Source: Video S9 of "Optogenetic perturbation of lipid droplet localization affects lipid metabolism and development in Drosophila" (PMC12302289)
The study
The authors build a light-controlled tool that links lipid droplets to motor proteins. The droplet-targeting part of PLIN2 is fused to mCherry and CRY2, and a motor or motor adaptor is fused to CIBN; CRY2 and CIBN bind each other under blue light. They use it in cultured cells and in Drosophila.

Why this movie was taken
It is one of three matched movies (no motor construct, KIF5A, BICDN) filming droplets and microtubules together. Here COS-7 cells express PLIN2(1–191)-mCherry-CRY2 (lipid droplets, red to orange), EMTB-miRFP647nano3 (microtubule marker, magenta) and BICDN-EGFP-CIBN. BICDN is the N-terminal part of an adaptor for dynein, a motor that walks toward microtubule minus ends. Live confocal imaging; blue light (488 nm) for 30 min. Left panel: droplets and microtubules merged; right panel: microtubules alone (colours and panels inferred from the frames). The clock reads hours:minutes, 00:01 to 00:29 in the usable frames. Scale bar 10 µm.

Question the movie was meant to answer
What happens, if anything, to the lipid droplets and to the microtubule network during blue light when the droplets can be linked to the dynein adaptor?

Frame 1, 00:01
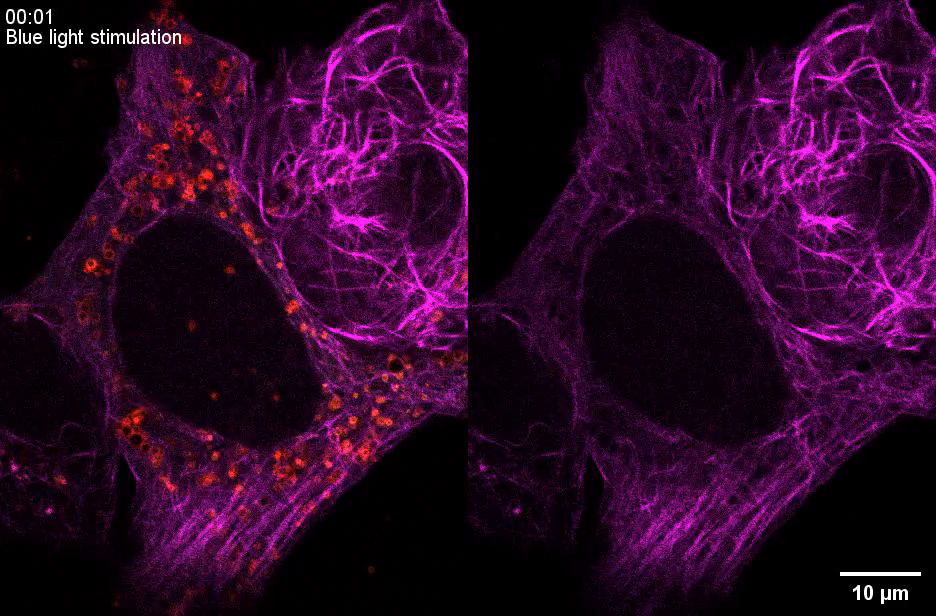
The central COS-7 cell stores neutral lipid in droplets, each a fat core under a phospholipid monolayer, and spreads them along a microtubule network that serves as track and scaffold. The PLIN2 fragment sits on the droplet surface, so many larger droplets appear as rings around an unlabelled core. In cells like these, microtubule minus ends usually gather near the centrosome and Golgi beside the nucleus. Dynein recruited and activated through BICDN should therefore haul droplets inward once blue light joins CRY2 to CIBN. The experiment asks whether it does so, and whether many motor-loaded droplets also pull on the tracks themselves.

At one minute of light, the droplets are still dispersed: they fill the cytoplasm on opposite sides of the nucleus, line its flanks and extend into the peripheral lobes, with only small local clumps. A faint extra haze, probably BICDN-EGFP, fills this cell's cytoplasm but not its nucleus, so the cell probably carries the adaptor; the signal is too weak to show which droplets have bound it. In the study's hepatocyte movie (Video S6), BICDN coats droplets within half a minute, so linkage may already have begun here. EMTB shows a fine mesh around the nucleus and parallel arrays running toward one edge, with no obvious single focus. The neighbour lacks the haze, and its thick, curled bundles probably reflect high EMTB expression, which can bundle and stabilise microtubules, so its network is a poor reference for normal organisation.

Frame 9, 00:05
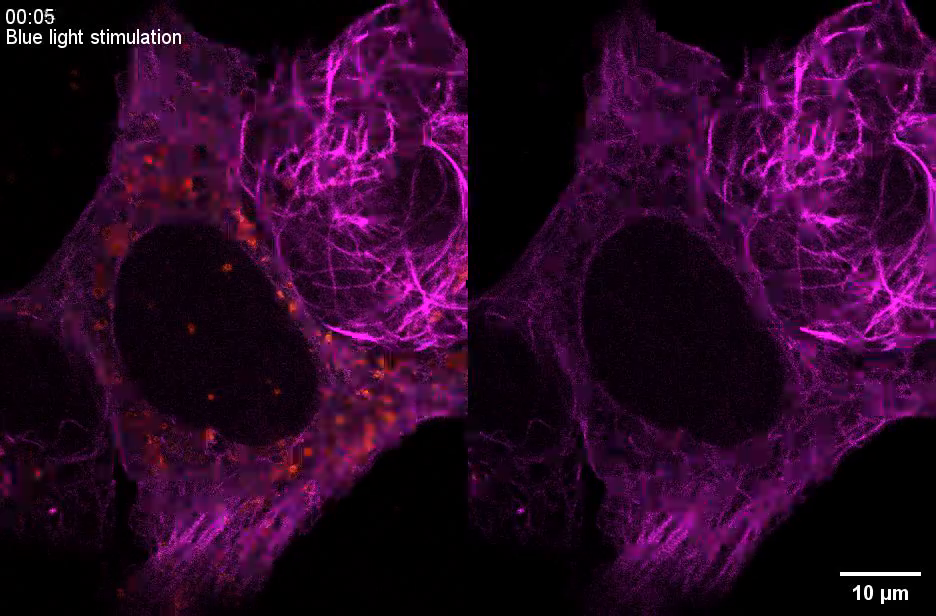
Droplets are leaving the far parts of the cell, as expected if BICDN has begun to engage dynein on them. The tip of the upper lobe, dotted with droplets at one minute, has lost over 80% of its droplet signal by four, while droplets remain nearer the nucleus and in the lobe beside the neighbour. The sparse droplets among the parallel microtubules have also thinned, by about half. There is no single collection point yet, so this looks like early clearing of the periphery. Uniform bleaching is an unlikely cause, because the lobe beside the neighbour keeps about 90% of its signal over the same minutes; movement out of the focal plane could still account for part of the loss.

The few puncta within the nuclear outline barely move. They may lie inside the nucleus, beyond the reach of cytoplasmic dynein, or be confined above or below it.

EMTB still shows a spread mesh and the parallel arrays at four minutes, so droplets appear to redistribute before any clear collapse of their tracks. Compression blur at five minutes hides finer microtubule changes. The neighbour's bundles shift too, but it has few visible droplets, so droplet pulling is a doubtful cause.

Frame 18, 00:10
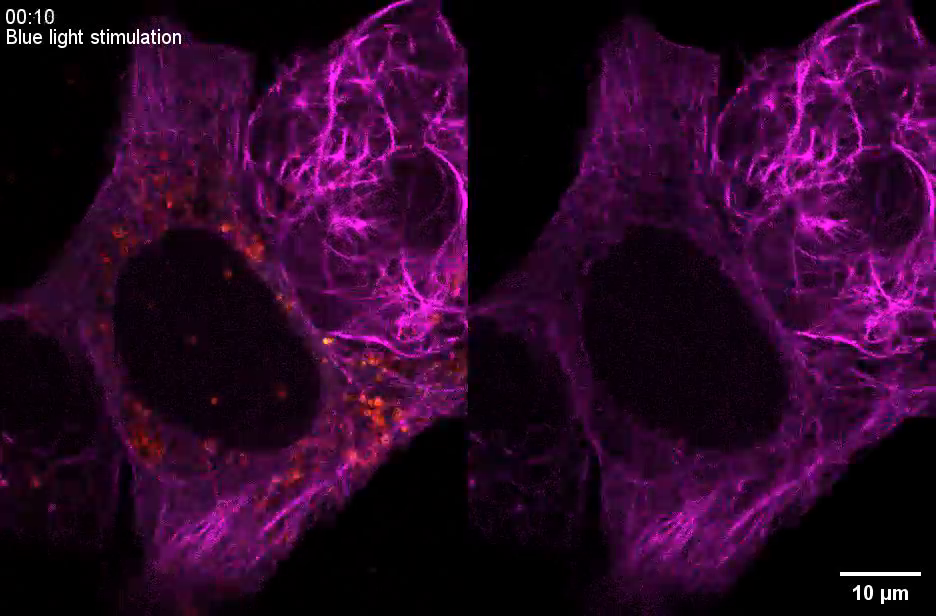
The droplets have thinned into several local groups instead of converging on one centre. By ten minutes, they lie above the nucleus, along its flank beside the neighbour, at its opposite lower flank and, most tightly, in the lobe below the neighbour, several micrometres from the nucleus. These places already held droplets at one minute, and the share lying close to the nucleus has hardly changed since four minutes, so the groups are partly what remained after the outlying cytoplasm emptied. The upper lobe's tip stays empty. Dynein could produce several groups if minus ends lie at several sites, or if droplets carrying many motors crosslink nearby microtubules and draw one another together. CRY2 also self-associates under blue light in other work (PMC5601944), so droplet–droplet adhesion could contribute without a motor; the no-motor movie would test that.

A few small puncta where the lobe meets the nuclear flank brighten with the probable EGFP signal between seven and ten minutes, suggesting that BICDN is building up on droplets there.

The puncta within the nuclear outline hold their places to within about a micrometre, though one has dimmed, consistent with bleaching or a focus change.

EMTB still marks aligned bundles along the lower margin, no more aligned than at one minute, and strands beside the lobe's droplet group. Blur hides finer changes, but the network has not collapsed onto a focus.

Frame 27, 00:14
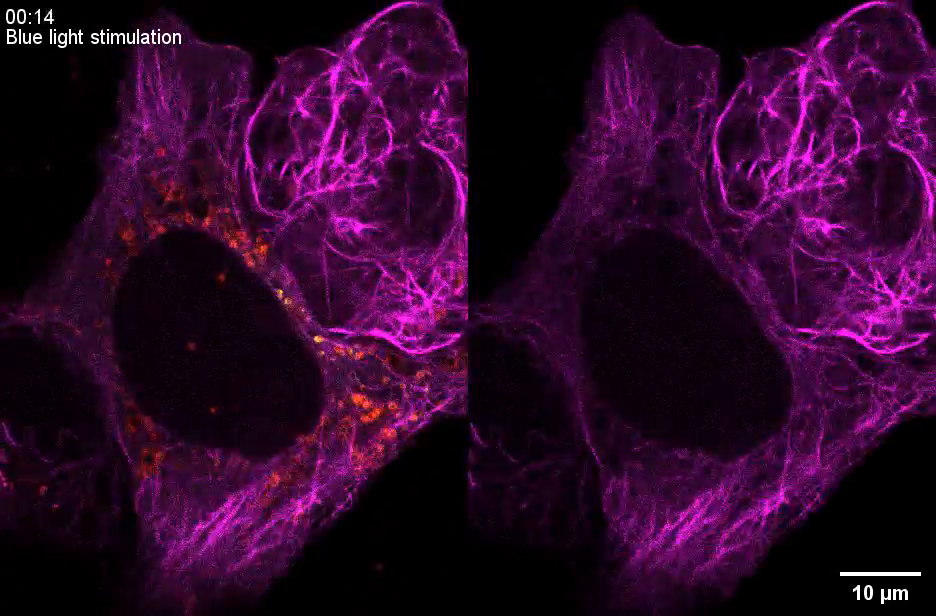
The droplets keep their several gathering sites, but the nuclear flank beside the neighbour is filling in. Bright puncta now line the narrow cytoplasmic strip between the group above the nucleus and the lobe, where microtubule strands also run, and the droplet signal there and at the lobe's neck has at least roughly doubled since ten minutes. Dynein may be moving droplets along these tracks, although their starting points cannot be traced. The brightest puncta of the strip and neck also carry much more of the probable EGFP signal than droplets elsewhere, which suggests that the droplets collecting here are those that hold most BICDN; autofluorescent lysosomes are an alternative. The lobe group stays compact but separate and the upper lobe's tip stays clear, so droplets in different places respond unequally, perhaps because they carry different numbers of adaptors or are entangled.

One punctum within the nuclear outline appears about 4 µm closer to the nuclear margin at eleven minutes, then fades. If it is the same object, it was probably a cytoplasmic droplet above or below the nucleus. The other three barely moved.

EMTB resolves long filaments in the upper lobe and bundles along the lower margin. The neighbour sharpens too, so reduced compression blur explains at least part of this. The tracks remain extended, without collapsing toward the droplets.

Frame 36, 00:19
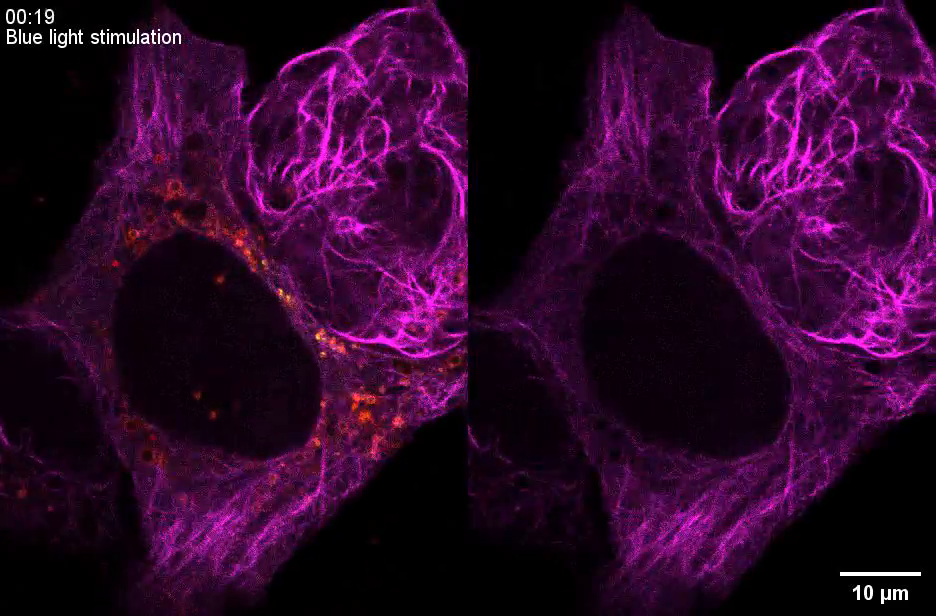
The droplets are drawing closer to the nucleus along the flank beside the neighbour. At the lobe's neck, a loose row condenses into a tight cluster against the nuclear margin by nineteen minutes, its centre moving about 1.5 µm in five minutes, and the strip above it stays lined with bright droplets. So slow a net shift fits dynein hauling that is often interrupted or opposed, rather than free runs. The puncta of the strip and neck remain the strongest carriers of the probable EGFP signal. Droplets among the lower-margin microtubules also thin out, by about half, although focus may contribute. The main lobe group persists but looks looser, so local gathering has not locked everything in place.

One punctum within the nuclear outline travels about 6 µm toward another. This weakens the earlier idea that these puncta are confined: this one is probably a cytoplasmic droplet above or below the nucleus, though movement inside the nucleus cannot be excluded.

EMTB still marks the lower margin, with filaments finer than at fourteen minutes and no gain in alignment, so progressive bundling there is unsupported. In the upper lobe, however, long filaments now run much more nearly parallel to the lobe's axis than the fine mesh seen at four minutes. Emptying of droplets or cell tension might align them, but a change of focus could also bring a different layer into view.

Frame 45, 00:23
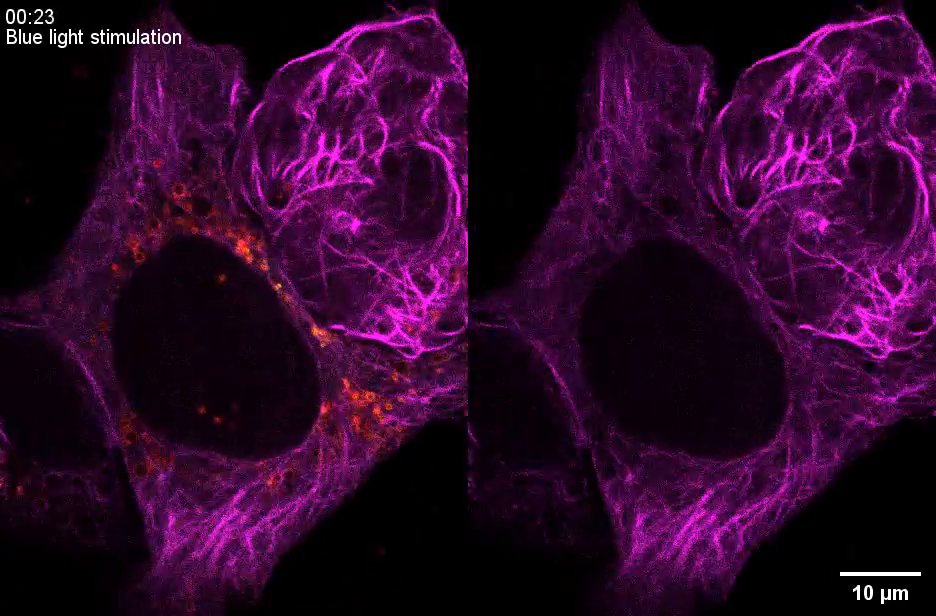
The droplets are consolidating within the sites they already occupy, and little new long-range transport is visible. At the lobe's neck, the cluster keeps drawing in and tightening against the nuclear margin through to 23 minutes, its outward tail lost on the way. Farther along the flank, droplets crowd more tightly beside the upper nucleus as the narrow strip between these two groups thins. Dynein could be moving strip droplets into that group, but individual paths cannot be followed, and focus or bleaching may contribute. The main lobe group remains separate and loosely spread, with little of the probable EGFP signal, so probably not all droplets are engaging motors or reaching usable tracks equally.

Within the nuclear outline, the punctum that had been travelling comes to about 2 µm from its lower partner by twenty minutes and then stops. The pair afterwards shifts together by less than a micrometre, more like drift of their surroundings than independent hauling.

EMTB still marks extended arrays in the upper lobe, where filaments remain aligned, and along the lower margin, where they look wavier. With no focus forming near the droplet clusters, the tracks show no clear droplet-driven collapse.

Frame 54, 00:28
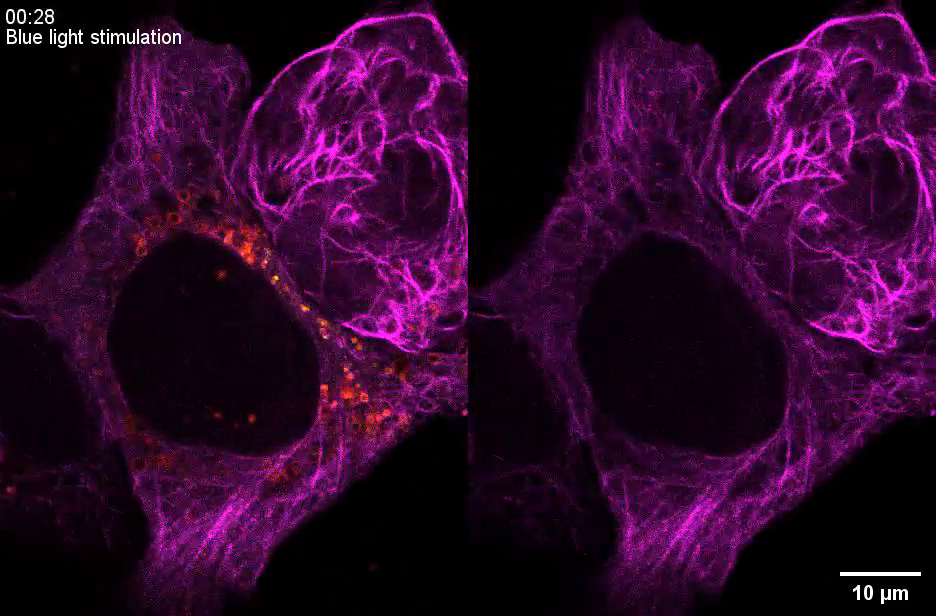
The droplets are still moving within the perinuclear region, but their gathering is reversible in places. Crowding rises beside the upper nucleus, where the group facing the neighbour gains about 30% in droplet signal between 23 and 25 minutes and stays dense. On this group's far side only one or two droplets fade by 26 minutes, while a ring-shaped one stays, so there is local packing and not an inward sweep of the whole group. This fits continued dynein hauling, although focus changes could add or remove some droplets.

At the lobe's neck, the cluster that was tightest at 23 minutes begins to loosen by 25, spreads into a string of puncta along the nuclear margin by 26, and by 28 minutes droplets partly bridge the gap to the main lobe group. Its droplets were therefore probably held by loose or changing attachments. The lobe group itself tightens, then spreads, so it shows no net compaction. Opposing kinesins or switching between tracks might explain such reversals; vesicles carrying only dynein–dynactin–BICD2 and a kinesin also reverse in vitro (PMC10662051).

The two lower puncta within the nuclear outline no longer sit as a close pair: by 26 minutes two are seen about 4–5 µm apart. Either one moved several micrometres or another came into focus.

EMTB-labelled lower-margin filaments look straighter again, so their waviness was transient. The microtubule arrays remain extended, with no focus at the droplets: rearranging the cargo has not visibly collapsed its tracks.

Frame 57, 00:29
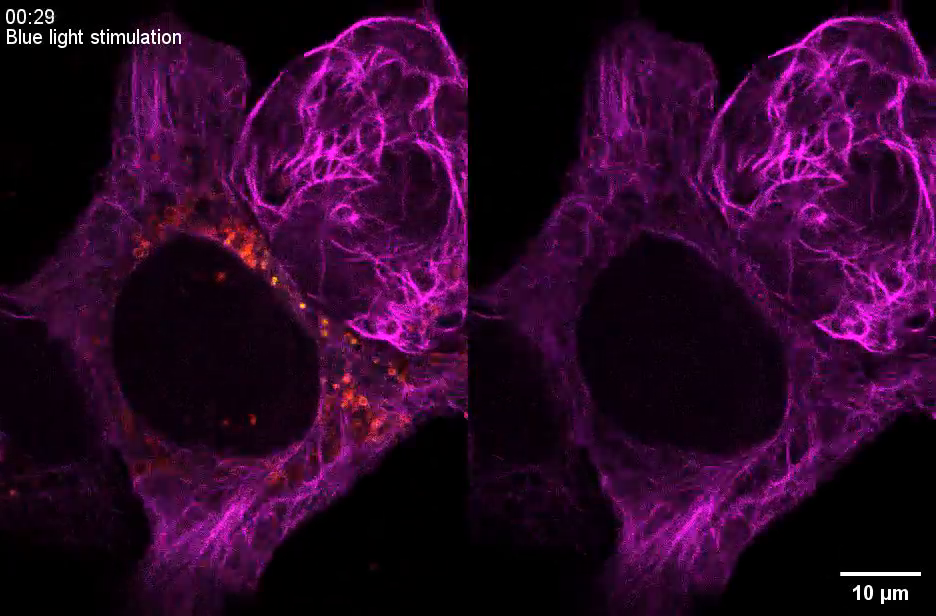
The droplets have nearly paused over this last minute or so: the puncta lining the strip between the nucleus and the neighbour hold their positions to within about a micrometre, and the dense group above them stays against the nuclear margin. The lobe group remains loose. Some outer droplets of the upper group fade, and one lower punctum within the nuclear outline dims and shifts by 1–2 µm, but blur or a focus change could explain this. Droplets at these sites are probably near usable minus ends, crowded, or held by opposing attachments.

Across the half hour, droplets left the upper lobe's tip and concentrated at several sites, mostly around the nucleus: the share of in-plane droplet signal within 3 µm of it rose from about 20% to 40%. The probable EGFP signal is strongest on the neighbour-facing flank, where droplets packed, which fits dynein recruitment through BICDN. In the no-motor cell (Video S7), droplets under the same light largely keep their places, so CRY2 clustering or ordinary movement alone probably does not account for the shift, though that is one cell against one.

EMTB still marks extended arrays in the upper lobe and lower margin, without a focus at the droplets. The upper lobe's filaments stay more aligned than at the start, possibly a focus effect. Here, cargo was redistributed without visible collapse of the microtubule network, though subtler remodelling could be missed.

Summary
PLIN2(1–191) coats lipid droplets and carries CRY2. Blue light should bind CRY2 to CIBN on BICDN, which recruits dynein to walk droplets toward microtubule minus ends. A faint signal, probably BICDN-EGFP, fills the central cell's cytoplasm and later brightens on some droplets; dynein itself is not displayed.

At 00:01 the droplets were dispersed through the upper lobe, around the nucleus and among the lower-margin microtubules. By 00:04 the upper lobe's tip had lost over 80% of its droplet signal. By 00:10 droplets remained in several groups: above the nucleus, along the flank beside the neighbour, at the lower flank and in the lobe below the neighbour. From about 00:11 they packed along the neighbour-facing flank, where the probable EGFP signal was strongest; the cluster at the lobe's neck tightened until 00:23, then loosened, while crowding beside the upper nucleus rose further. At 00:29 a dense group sat against the upper nucleus, the lobe group remained separate, and the opposite and lower flanks held few droplets. EMTB-labelled microtubules stayed extended throughout.

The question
During blue light, droplets left distal cytoplasm and concentrated incompletely near the nucleus, at several sites: the share of in-plane droplet signal within 3 µm of the nucleus rose from about 20% to 40%. The microtubule network showed no collapse and no focus around them. Its one lasting change is that filaments in the emptied upper lobe run more nearly parallel from about 00:14–00:19 onward than at 00:01–00:04; focus or image quality could contribute. Comparing 00:01 with 00:04 shows the clearing; 00:19, 00:23 and 00:29 show perinuclear packing alongside extended arrays.

The movie answers partly. The matched cells support a motor cause: with no motor (Video S7) droplets largely keep their places for 30 minutes, so CRY2 clustering alone probably does not explain the shift, and with KIF5A (Video S8) they collect at the periphery instead. In another BICDN cell (Video S6) the adaptor coats droplets within half a minute. Here there is no pre-light period, each condition is one cell, and total in-plane droplet signal falls by about half. Uniform bleaching does not fit the early part, because the lobe kept its signal while the tip emptied, but droplets leaving the focal plane could contribute. Blur, notably from 00:05 to 00:10, could hide subtle microtubule changes.

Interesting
1. The whole nucleus shifts about 2 µm away from the upper lobe between 00:01 and 00:19, mostly after 00:07, as droplets pack beside it, while the neighbour stays within about half a micrometre. Droplet crowding or dynein forces might push or turn the nucleus. The motion is fairly certain, its cause is not; cell movement could explain it. Test: label the nuclear envelope, image in 3D, and compare with several no-motor cells.

2. Droplets in the lobe below the neighbour never merge with the perinuclear group, and they carry little of the probable EGFP signal that marks the puncta on the nuclear flank. Unequal adaptor loading is therefore a plausible cause; local minus ends or opposing kinesins are others, and some of the bright flank puncta might be autofluorescent lysosomes. Persistence is fairly certain, its cause is not. Test: image EGFP separately and measure BICDN per droplet, label lysosomes, centrosome, Golgi and CAMSAP2, and inhibit kinesin-1.

3. Puncta within the nuclear outline behave differently: one travels about 6 µm between 00:14 and 00:19 to join a lower one, and by 00:26 two lie about 4–5 µm apart. Some may be cytoplasmic droplets over or under the nucleus; others could be inside it, since nuclear lipid droplets are known (PMC8846306). Moderate confidence in the motion, low in location. Test: 3D imaging with lamin and neutral-lipid labels.

